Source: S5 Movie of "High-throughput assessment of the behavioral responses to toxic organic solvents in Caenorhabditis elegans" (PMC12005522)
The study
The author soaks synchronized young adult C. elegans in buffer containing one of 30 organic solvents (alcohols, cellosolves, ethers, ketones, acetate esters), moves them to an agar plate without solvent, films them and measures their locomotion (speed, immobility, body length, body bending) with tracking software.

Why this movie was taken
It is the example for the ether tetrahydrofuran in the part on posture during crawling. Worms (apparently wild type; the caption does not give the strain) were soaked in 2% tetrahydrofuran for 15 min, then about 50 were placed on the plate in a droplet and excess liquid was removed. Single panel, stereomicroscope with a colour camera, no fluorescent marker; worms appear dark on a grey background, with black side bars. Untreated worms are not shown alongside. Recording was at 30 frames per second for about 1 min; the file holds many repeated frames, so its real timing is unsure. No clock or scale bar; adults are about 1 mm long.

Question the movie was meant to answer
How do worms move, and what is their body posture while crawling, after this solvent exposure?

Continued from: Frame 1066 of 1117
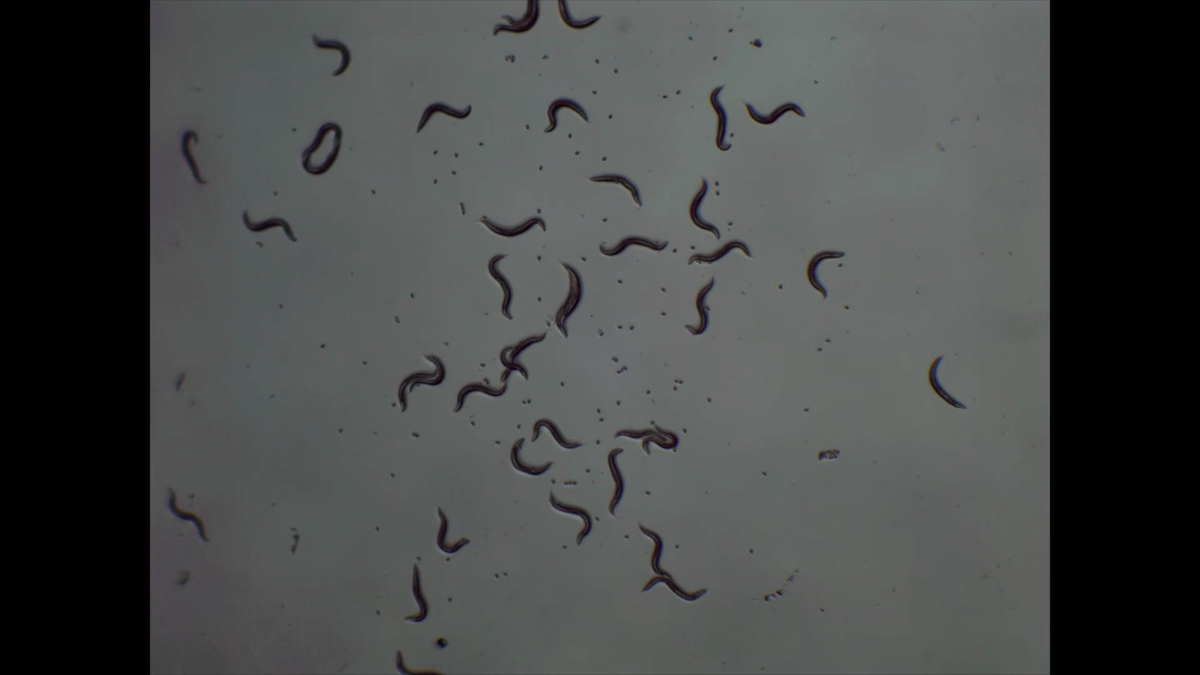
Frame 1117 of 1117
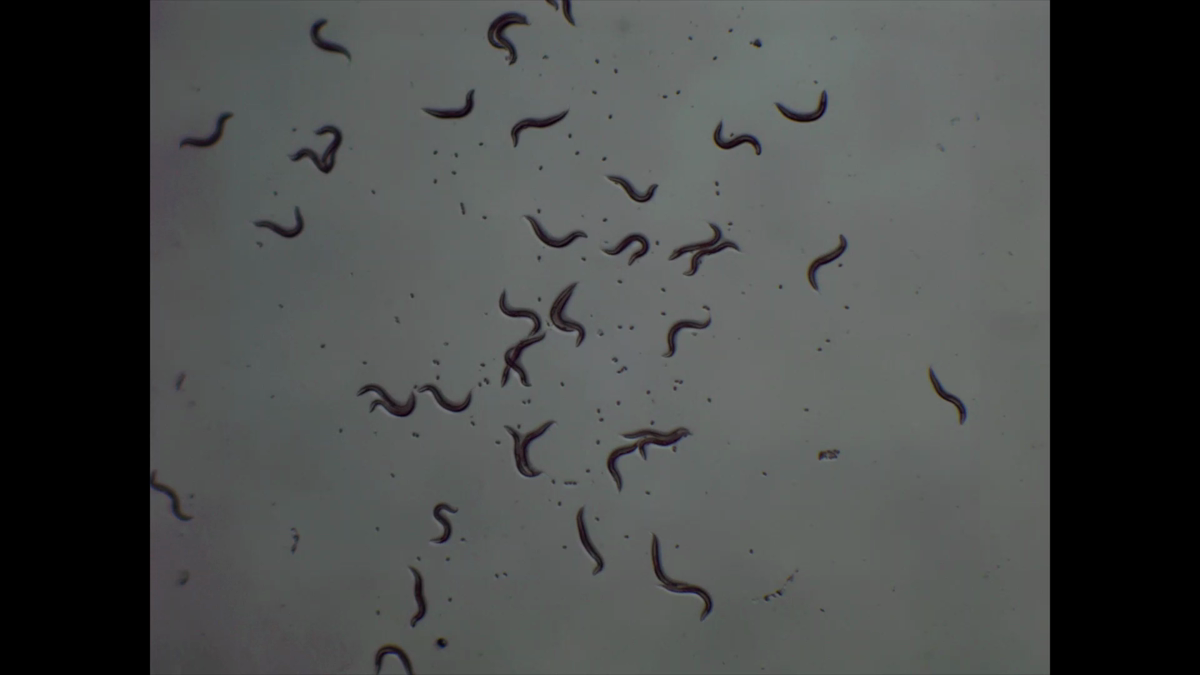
The motor circuit is still sending full travelling waves through some treated worms as the recording ends. One above the central pair goes from trough to arch and back to trough while advancing about two-thirds of a body length, so muscle alternation and grip give useful thrust. Its right-hand neighbour deepens its bends into a tight U with little travel, perhaps turning.

Low drive lifts further: the small curved worm reshapes into an S and advances slightly, and both rightmost worms open from C to S. Sustained contracture is therefore unlikely, but fading solvent and spontaneous rousing can't be separated. A fresh pair of ovals, probably eggs, is left where a worm pulls away on the left.

Contacts still turn over. The joined worm crawls free of the knot, the ring breaks into a folded tangle that fits two bodies, and two worms below centre align, then fork.

Overall, tetrahydrofuran leaves wave generation working but changes its form. Compared with the controls, bends stay deeper to the end (end-to-end span about 0.81 of body length against 0.88) and bodies stay about 12% shorter. Posture therefore recovers little while the worms are filmed.

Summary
*C. elegans* crawls by alternating contraction of dorsal and ventral body-wall muscle; the bend passes along the body, and agar grip turns it into thrust. The first group (frames 91–391) is the untreated control, as the opening title "Control" states. Shallow S-shaped waves carried most of these worms forward with little slip, worms slid out of bundles, and many left the field. Two reversed: one then resumed forward crawling (286–364), and one swung its head round through a deep hook onto a new heading (91–391).

A second title, "After 2 % tetrahydrofuran exposure", introduces the treated group (484–1117). These worms still alternated and propagated bends, but many held deeper C, J or U shapes, turned sharply or re-formed contacts. Several barely moved for long intervals; most of those followed later rebent or crawled (739–1117), and tight folds reopened (592–961). Held postures were therefore mostly not fixed contracture. Fading solvent could explain the rousing, as could ordinary pausing. New ovals, probably eggs, also appeared on bare agar from about frame 700. Times in seconds are unsure, but frames advance at the same cadence in both parts, so the groups can be compared frame for frame.

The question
The movie answers this fairly well. After tetrahydrofuran, worms still crawl by travelling bends that give useful thrust (592, 961, 1117), but they do so with deeper bends and more slowly than controls. A lone treated worm typically spans 0.82 of its body length end to end, against 0.88 in controls, and usually carries one change of curve instead of two. Body length is about 13% less. Steady crawlers take about 74 frames per bend cycle against 52, while gaining about 0.6 and 0.5 body length per cycle, so slower waves, pauses and turns, rather than slipping, explain the reduced travel. About 15% of brief observations find a treated worm nearly still, against 3% in controls. I saw no general paralysis or rigid straightening. The posture change goes the same way as in the study's 2-butanone example (span 0.76) and opposite to its isopropanol example (0.96). It hardly relaxes by the end. These are lone worms from one plate per condition, crowding differs, and time since the soak is unknown, so the size of the effect is provisional.

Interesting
1. Egg-like ovals cover the treated plate from 484, and more appear at ten or more spots that had been bare, often in pairs or short strings where worms draw away (700–1117). None appeared that way in the control part, though it is about half as long. Wild-type worms normally retain eggs without food (PMC12002139), so laying here, if the plate lacks food, could mean that solvent or its withdrawal excites vulval muscle or its motor neurons. The appearance of ovals is clear; that they are eggs is probable, the cause uncertain. Count eggs laid after rinsing, treated against buffer-soaked, and test egg-laying mutants.

2. Treated worms are both shorter and more deeply bent. Raised muscle tone or weakened GABAergic inhibition would produce both, and slower waves could follow if each muscle relaxes late; this is plausible but untested, and batch size differences could explain the length. Measure the same animals before and after the soak, image calcium in dorsal and ventral muscle, and test GABA mutants.

3. Still worms resume bending at different times (739–1117), once as a neighbour arrives (811), yet posture stays altered. Reversible depression of motor drive, possibly overcome by touch, is plausible with low confidence, and it may be separate from the effect on bend depth. Film through a longer recovery, apply standardized touch, and image motor neurons.

